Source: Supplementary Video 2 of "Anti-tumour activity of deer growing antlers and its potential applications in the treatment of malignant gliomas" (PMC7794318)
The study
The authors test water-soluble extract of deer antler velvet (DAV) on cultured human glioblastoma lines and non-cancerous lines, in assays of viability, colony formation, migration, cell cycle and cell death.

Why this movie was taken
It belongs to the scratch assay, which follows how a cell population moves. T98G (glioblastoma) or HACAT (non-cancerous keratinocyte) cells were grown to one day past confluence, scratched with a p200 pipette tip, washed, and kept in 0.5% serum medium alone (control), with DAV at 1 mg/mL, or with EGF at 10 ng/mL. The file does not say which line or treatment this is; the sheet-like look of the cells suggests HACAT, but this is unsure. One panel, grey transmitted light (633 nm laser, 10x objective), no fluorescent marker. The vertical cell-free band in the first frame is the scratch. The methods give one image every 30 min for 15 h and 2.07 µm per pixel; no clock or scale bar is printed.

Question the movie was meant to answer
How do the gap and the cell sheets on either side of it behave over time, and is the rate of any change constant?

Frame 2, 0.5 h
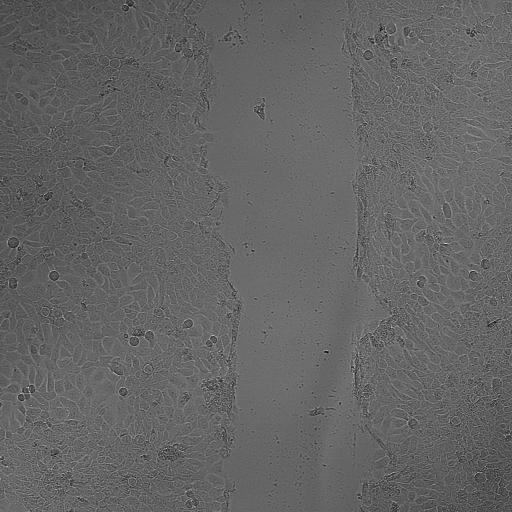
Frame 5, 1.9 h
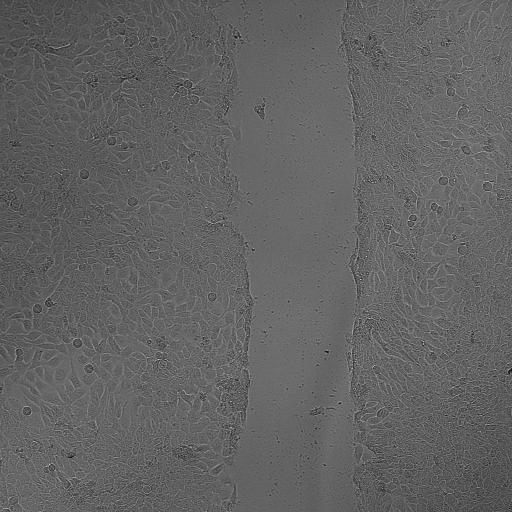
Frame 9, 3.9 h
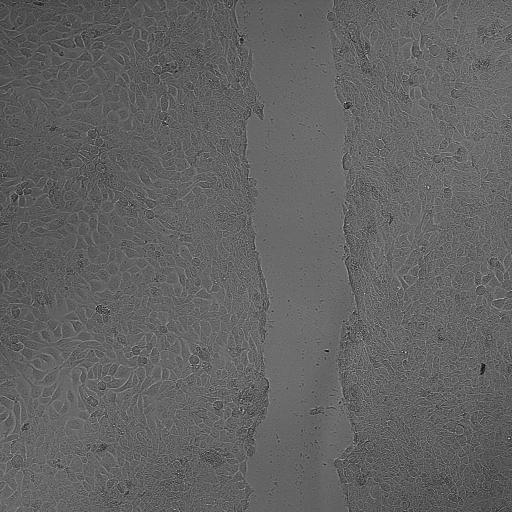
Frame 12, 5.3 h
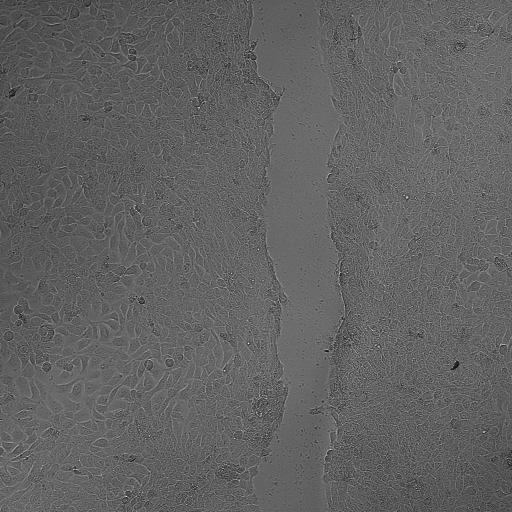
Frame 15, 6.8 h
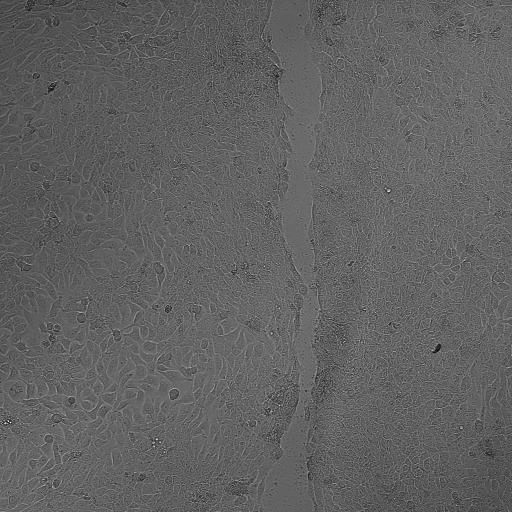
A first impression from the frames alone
Inverted speed gradient: deep followers outrun the wound margin, so tissue converges on a free edge. From the first interval deep tissue shifts woundward, and by 1.9 to 3.9 h it moves about twice (left) to several times (right) as far as its own margin, while marks on the bare substrate stay put. In many spreading epithelia speed falls with distance from the front, because leaders pull first. Inference: followers crawl or relieve stored crowding by themselves and the edge is the slow element. The over-confluent start (one day past confluence) could store that pressure.

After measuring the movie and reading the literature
Deep skin-cell tissue flows faster than wound edge
In all three movies of scratched human skin-cell sheets the tissue 170-350 µm behind the cut slides faster than the edge, but in one of the six sheets it slides away from the cut, so this looks more like a whole-sheet flow meeting a slow edge than like followers pushing the wound closed.

When an epithelial sheet is cut, the usual picture is that edge cells lead and speed falls off behind them, as in MDCK strips. In this movie of HACAT keratinocytes with EGF the order is reversed. From about 2 to 6 h, cells near the left margin move at 22 µm/h and tissue some 170-250 µm behind at 47-48; on the right the figures are 13 and 34-37, while the bare gap reads zero. This uses every tissue window, without selection. The inversion is not there at once on the left, where speeds are level for two hours. The strip behind each edge is compressed at about 0.17 per hour.

The order holds in 6 of 6 HACAT sheets in three movies, and is the opposite in 6 of 6 T98G sheets, where the margin is fastest. So the method does not create it.

Direction is what limits the reader's interpretation. Deep tissue heads for the wound in five of the six HACAT sheets. In the sixth, the right sheet of the untreated movie, the margin stands still while deep tissue leaves at 23-30 µm/h, stretching the strip between. Both sheets of that movie flow the same way. In the EGF and DAV movies convergence outlasts gap closure, though in the untreated movie the flow has mostly stopped by frame 18 with the gap open, and in the EGF movie the pattern has turned by frame 30.

What is seen, then, is that the margin is the slow part and that deep tissue is not drawn along by it. What is untested is why. No stress, polarity, z-section or unscratched well exists here. Release of stored crowding should be fastest at the free edge and should not run away from it, so I give it 10%. Followers crawling toward a wound signal get 22%. My preferred reading, at about 60%, is a sheet-wide flow meeting a slow rim. Confluent HaCaT are known to flow without a wound at up to 37 µm/h, and EGF can start it after starvation; in small wells they flow to the centre and thicken it, so a central scratch would look like a target. No starvation step is reported here, which weakens the match.

The source paper reports gap area only. Left as new is the inverted profile behind a HaCaT scratch; six searches of abstracts did not find it. Deciding tests: whole wells with no scratch and with an off-centre scratch, and z-sections to exclude one layer sliding on another.

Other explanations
1. Stored crowding released toward the gap (reader's version; 10%). For: culture one day past confluence; convergence in five sheets. Against: release should be fastest at the free edge and fade inward; V1 right flows away; flow outlasts closure in EGF and DAV. Needs stress data; none.
2. Followers crawling toward a wound signal, with margin cells slowed by the scratch (22%). For: five of six sheets woundward, from both sides in EGF and DAV; flow in V1 wanes early. Against: V1 right; continues after closure in two movies. Needs an unscratched or off-centre-scratched well; none available.
3. An upper layer or debris sliding over a slower basal sheet (7%). For: post-confluent culture, no z-sections. Against: cell outlines and marks share tracks. Not excluded.
4. Drift or matching bias (1%). Against: gap reads 0.1 µm/h, tissue-only windows, no filter, synthetic test.
5. Leader pulling as the main drive in HACAT: not compatible with the profile in 6 of 6 sheets; T98G (6 of 6) has the expected edge-fastest order, which also shows that the method does not create the inversion.

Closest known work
Nearest: PMC9371707 (opened, passages): confluent HaCaT re-fed after serum depletion flow from well edge to centre, density and thickness rising there. Same: cell line, bulk-driven flow, compaction. Differs: no scratch or free wound edge.
PMC6131553 (opened, passages): wound-free HaCaT flow, peak mean 37 µm/h, EGFR-dependent, EGF sufficient after starvation. Differs: no free edge, peak at 8-16 h.
PMC5990758 (opened, passages): MDCK strips, velocity high near the front and zero far from it: the opposite profile.
PMC13290391 (opened, passages): HB-EGF raises propulsion at the edge and in the bulk; no inverted profile in passages read.
PMC6110746 (abstract only): followers help choose leaders.
Left as new: the inverted profile behind a HaCaT scratch, including a slow margin when the bulk flows away.

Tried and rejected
Rejected: stage drift and matching bias.
Results against or weak: left sheet flat in frames 1-5; V1 left in frames 1-5 rises to 37 at 124 µm, then falls to 21 at 310 µm, so not monotonic; V3 right has the weakest gradient, 16 to 28, one tied block; V1 right away from the wound; V1 flow mostly stopped by frame 18 with the gap open, and EGF field all moving left or still by frame 30. Texture length across the edge fell only 5.0 to 4.4 µm (left) and 5.1 to 4.3 (right) at 166 µm in the main movie and showed no consistent change elsewhere; it is near the pixel limit. Five-hour material tracks agree in direction but have only 1-5 points per bin in the main movie. Large windows lost the signal. First texture script crashed and was rerun.

